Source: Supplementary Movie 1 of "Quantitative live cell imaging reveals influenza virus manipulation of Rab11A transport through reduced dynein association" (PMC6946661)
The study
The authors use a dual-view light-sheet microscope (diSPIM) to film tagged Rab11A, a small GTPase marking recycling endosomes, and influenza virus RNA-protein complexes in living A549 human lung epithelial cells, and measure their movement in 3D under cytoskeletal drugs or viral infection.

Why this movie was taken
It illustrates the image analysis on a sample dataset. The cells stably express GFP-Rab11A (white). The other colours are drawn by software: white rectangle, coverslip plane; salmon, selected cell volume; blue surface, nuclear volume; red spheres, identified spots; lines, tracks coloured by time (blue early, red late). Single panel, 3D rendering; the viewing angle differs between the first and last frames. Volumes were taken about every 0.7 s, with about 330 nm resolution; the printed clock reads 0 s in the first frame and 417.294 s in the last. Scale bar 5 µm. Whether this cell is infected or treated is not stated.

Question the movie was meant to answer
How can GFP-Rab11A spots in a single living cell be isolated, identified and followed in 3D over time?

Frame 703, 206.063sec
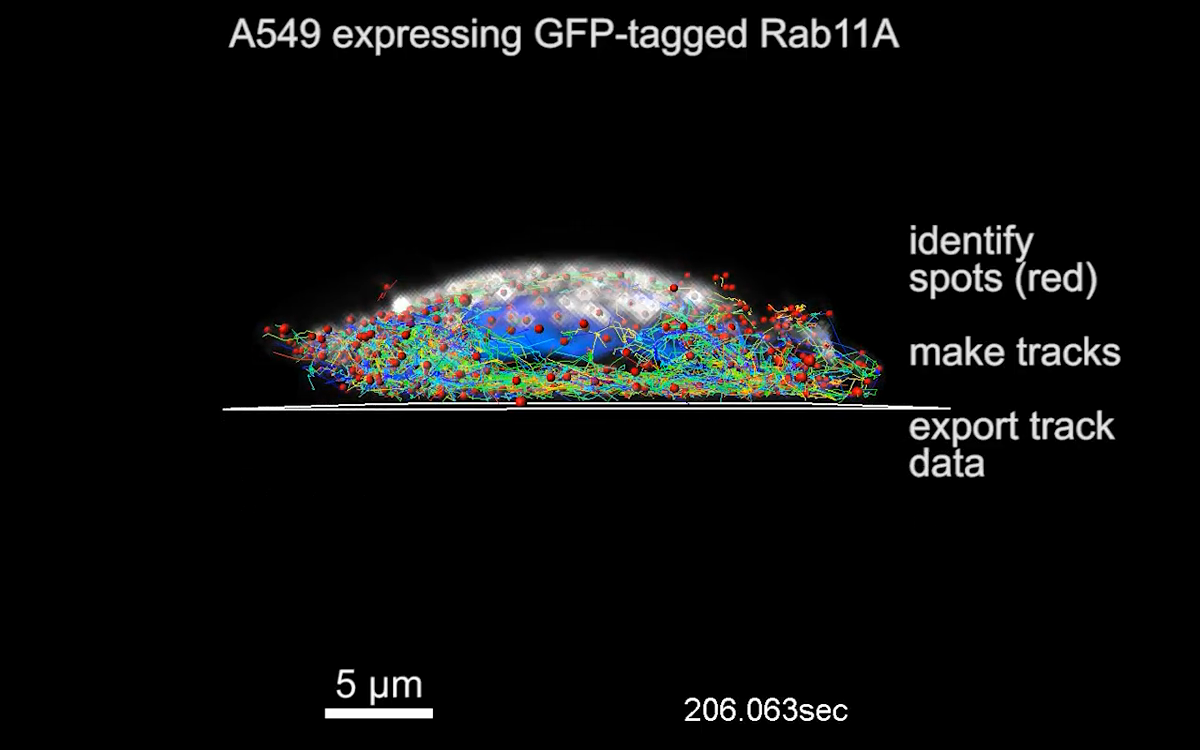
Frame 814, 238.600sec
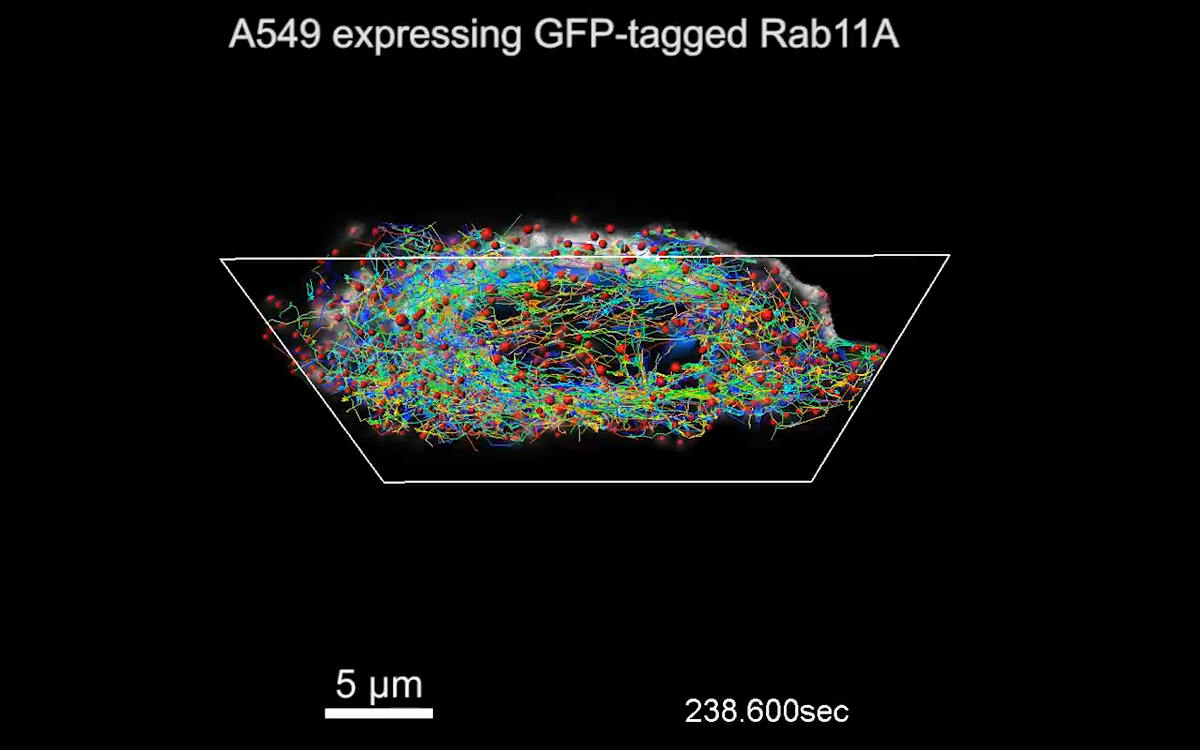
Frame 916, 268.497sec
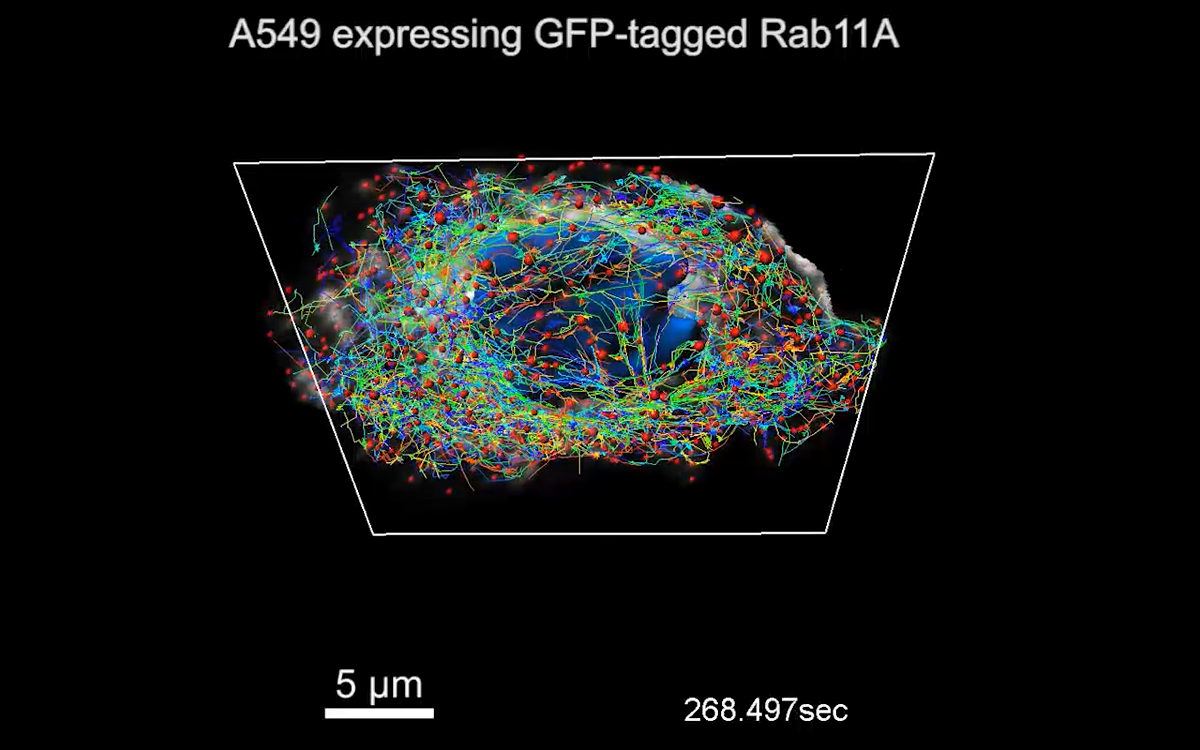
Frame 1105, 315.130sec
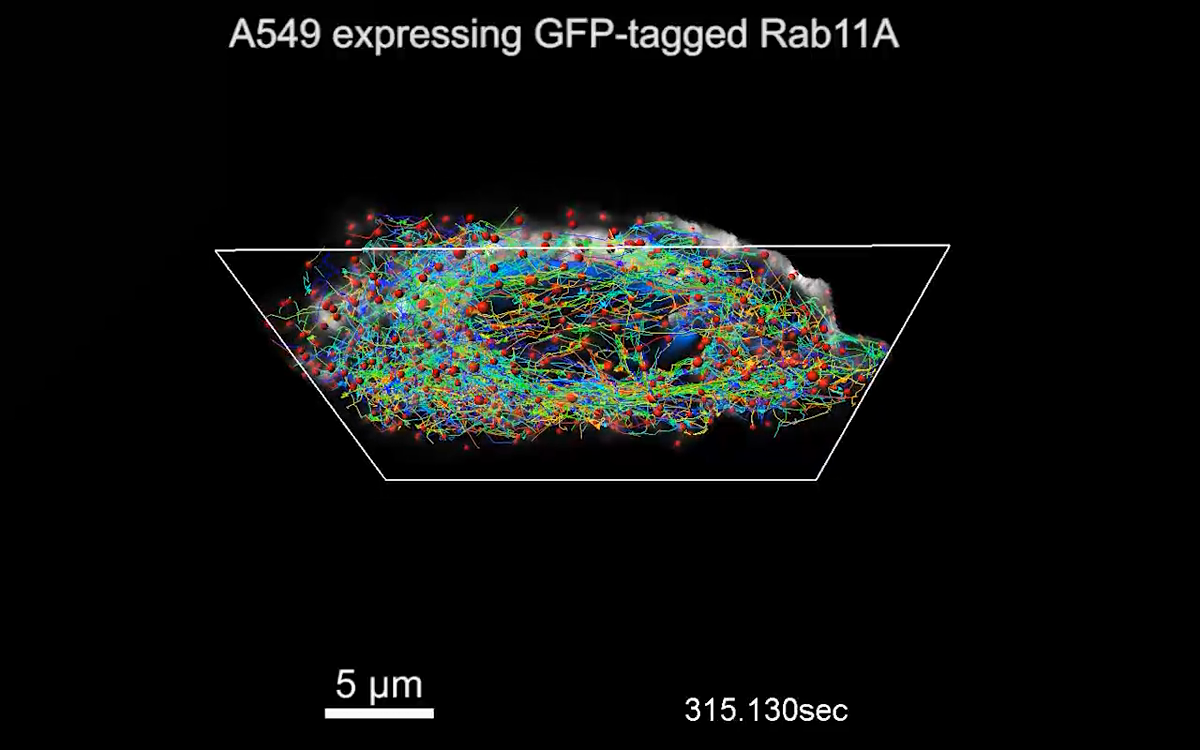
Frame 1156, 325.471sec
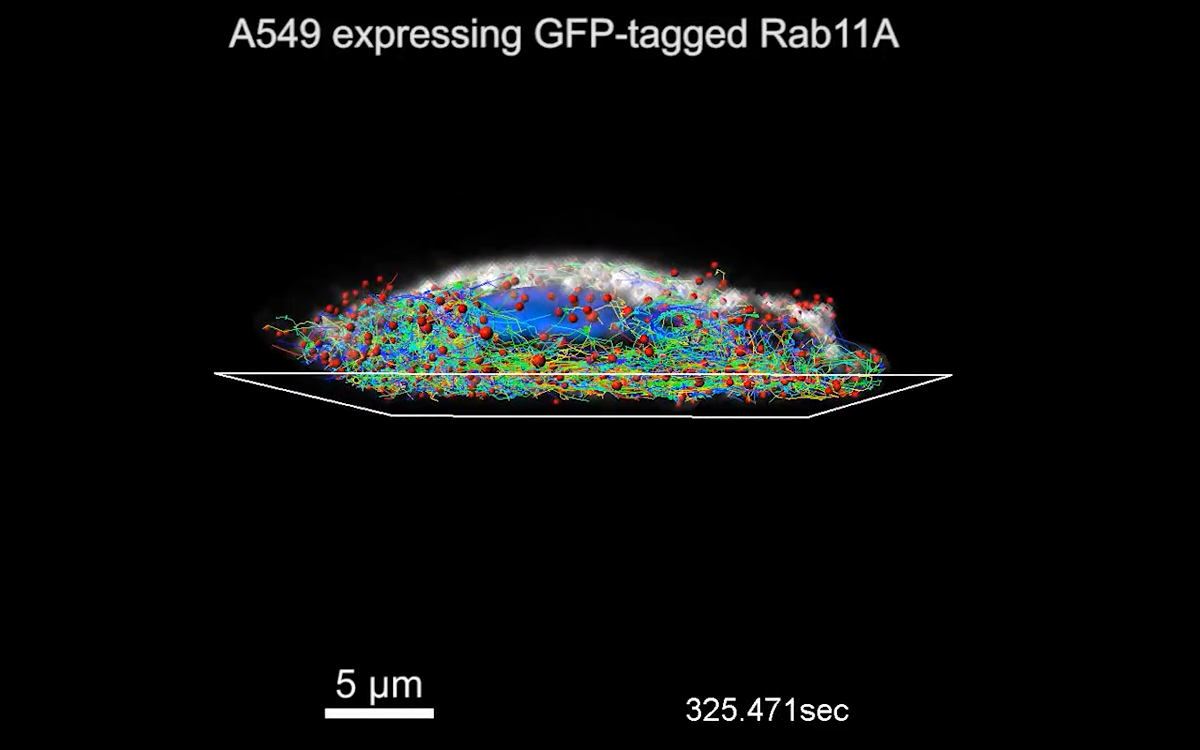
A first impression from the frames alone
A bright Rab11A strip appears along one cell margin between matched views of the cell. Seen: frames 642 and 1241 have nearly the same viewpoint, judged by the coverslip outline. The strip beside the nucleus is absent or very weak in 642 and obvious in 1241. Two other matched pairs agree: edge-on 728 has no bright shoulder where 1155 has one, and from below the rim is thinner and dimmer in 813 than in 1105. The cap is not comparably brighter, so a global contrast change is a poor explanation. This revises my notes, which called the strip a lasting group of clusters without noticing that it arose during the recording. Following the rotation, it lies on the same side as the thin contact line of frames 205-428. Inference: Rab11A endosomes may be accumulating along a cell-cell contact within about two minutes, which could mean recycling directed to lateral membrane. An equally serious alternative is that the neighbour's edge moved into a fixed cell mask. That would place another cell's vesicles in the dataset.

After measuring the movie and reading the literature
Neighbouring cell's glow grows inside fixed cell outline
In one filmed cell, a band of tagged-endosome signal really does brighten along one side, but it probably belongs to a brighter neighbouring cell whose edge was included in the hand-drawn outline used to isolate the filmed cell.

No unmasked frame is shown after 35 s, so the test that would decide whose signal this is cannot be run from the movie. What follows concerns one contact of one cell.

The first reader's strip is real. In 12 of 12 view-matched pairs the largest grey increase lies on the same neighbour-side margin, while the whole cell stays flat. With the region taken from a different pair, to limit selection, the late/early ratio is 1.47-2.16 in 10 of 10 pairs, against 0.83-1.07 at the mirrored margin. The pairs share one camera sweep and are not independent. The margin's upper contour rose roughly 1-2 um. A display change around frames 391-451 precedes every pair. Growth began earlier than the reader thought: in a fixed view the line's height above the interior nearly doubled between 59 and about 105 s.

The likeliest owner is the neighbour, about 80%. The outline of the isolated cell, laid on the unmasked frames, cuts through the bright neighbour, and the line inside the mask lies where the neighbour's edge stood. The outline stayed fixed to about 110 s. Methods describe hand-made surfaces.

Why it grew is less certain. The neighbour's edge shifted toward the target in 5 of 5 segments, at five thresholds, and after normalising brightness, while the neighbour itself dimmed slightly. But the shift is only 60-90 nm, below resolution. A control on the target's own dense region gave apparent motion in 12 of 12 directions, as large or larger in most, so I cannot say the shift exceeds ordinary rearrangement. It also slowed after 59 s, from about 0.07 to 0.02 px/s. I put a moving neighbour at about 55%; the neighbour brightening at its own edge would equally contaminate the mask. Gathering of the target's own endosomes is about 10%.

The paper's passages and figures I opened (Figs 1, 2, 3, 5 and Supplementary Fig. 9) do not report this. Supplementary Fig. 9 shows a similar static line inside a cropped cell, without comment. None of three other movies showed a growing strip, but that test was blunt.

The practical point is modest: another cell's light probably enters this illustrative dataset. I found no evidence that its vesicles were tracked or that any plotted statistic changed. The deposited raw volumes would settle ownership.

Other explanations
1. The target's own Rab11A endosomes gather at the contact: ~10%. For: local real rise. Against: the line starts at the neighbour's bright edge, with a dark gap on the target side in raw frames. Needs a junction marker or raw volumes; cannot be run. 2. The neighbour brightens or redistributes its own edge without advancing, seen through the mask (still contamination; ~25%, counted within the 80%): its rim was already bright in frames 1-118, and the measured advance is small. Against: its interior did not brighten in 0-35 s. 3. Display change, viewpoint or drift as sole cause: ~3%. A contrast change did occur around frames 391-451, before all pairs. Whole-cell means are flat, the mirrored margin did not rise, and cap and overlay shifts agree to ~1 px; cap red/blue changes in the 1240-646 pair may be slight tilt mismatch or rearrangement. Remaining ~7%: unassigned.

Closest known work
Nearest opened: PMC6946661, the source paper. Same: this movie, manual surface isolation, and a static bright line retained in the cropped cell of Supplementary Fig. 9. Left as new: only that such a line brightens over minutes in this 1 cell. Seen as search abstracts only, not opened: PMC4792928 (Rab11-dependent E-cadherin delivery in fly epithelium; junction-traffic rival), PMC5739595 (Rab coupling protein and N-cadherin in A549), PMC8091128 (Rac1-PAK1, Rab11 and junctions), PMC5113068 (Lineage Mapper, separates cell clumps mistakenly segmented as one cell).

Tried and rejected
Control for edge motion on the dense-cap boundary: too noisy to give a baseline, and so counts against the certainty of a neighbour advance. Spot counts in the strip region (late 0-3, early 6-8) do not show neighbour vesicles being tracked; if anything fewer spheres are visible late, though bright volume may hide them. Coarse margin sectors too blunt. Rim-peak time course depends on view. Late fixed-view box missed the strip. Linear extrapolation of the edge to 1 um dropped, because the edge slowed. Literature searches on contact recruitment and mask errors found no report among the hits.

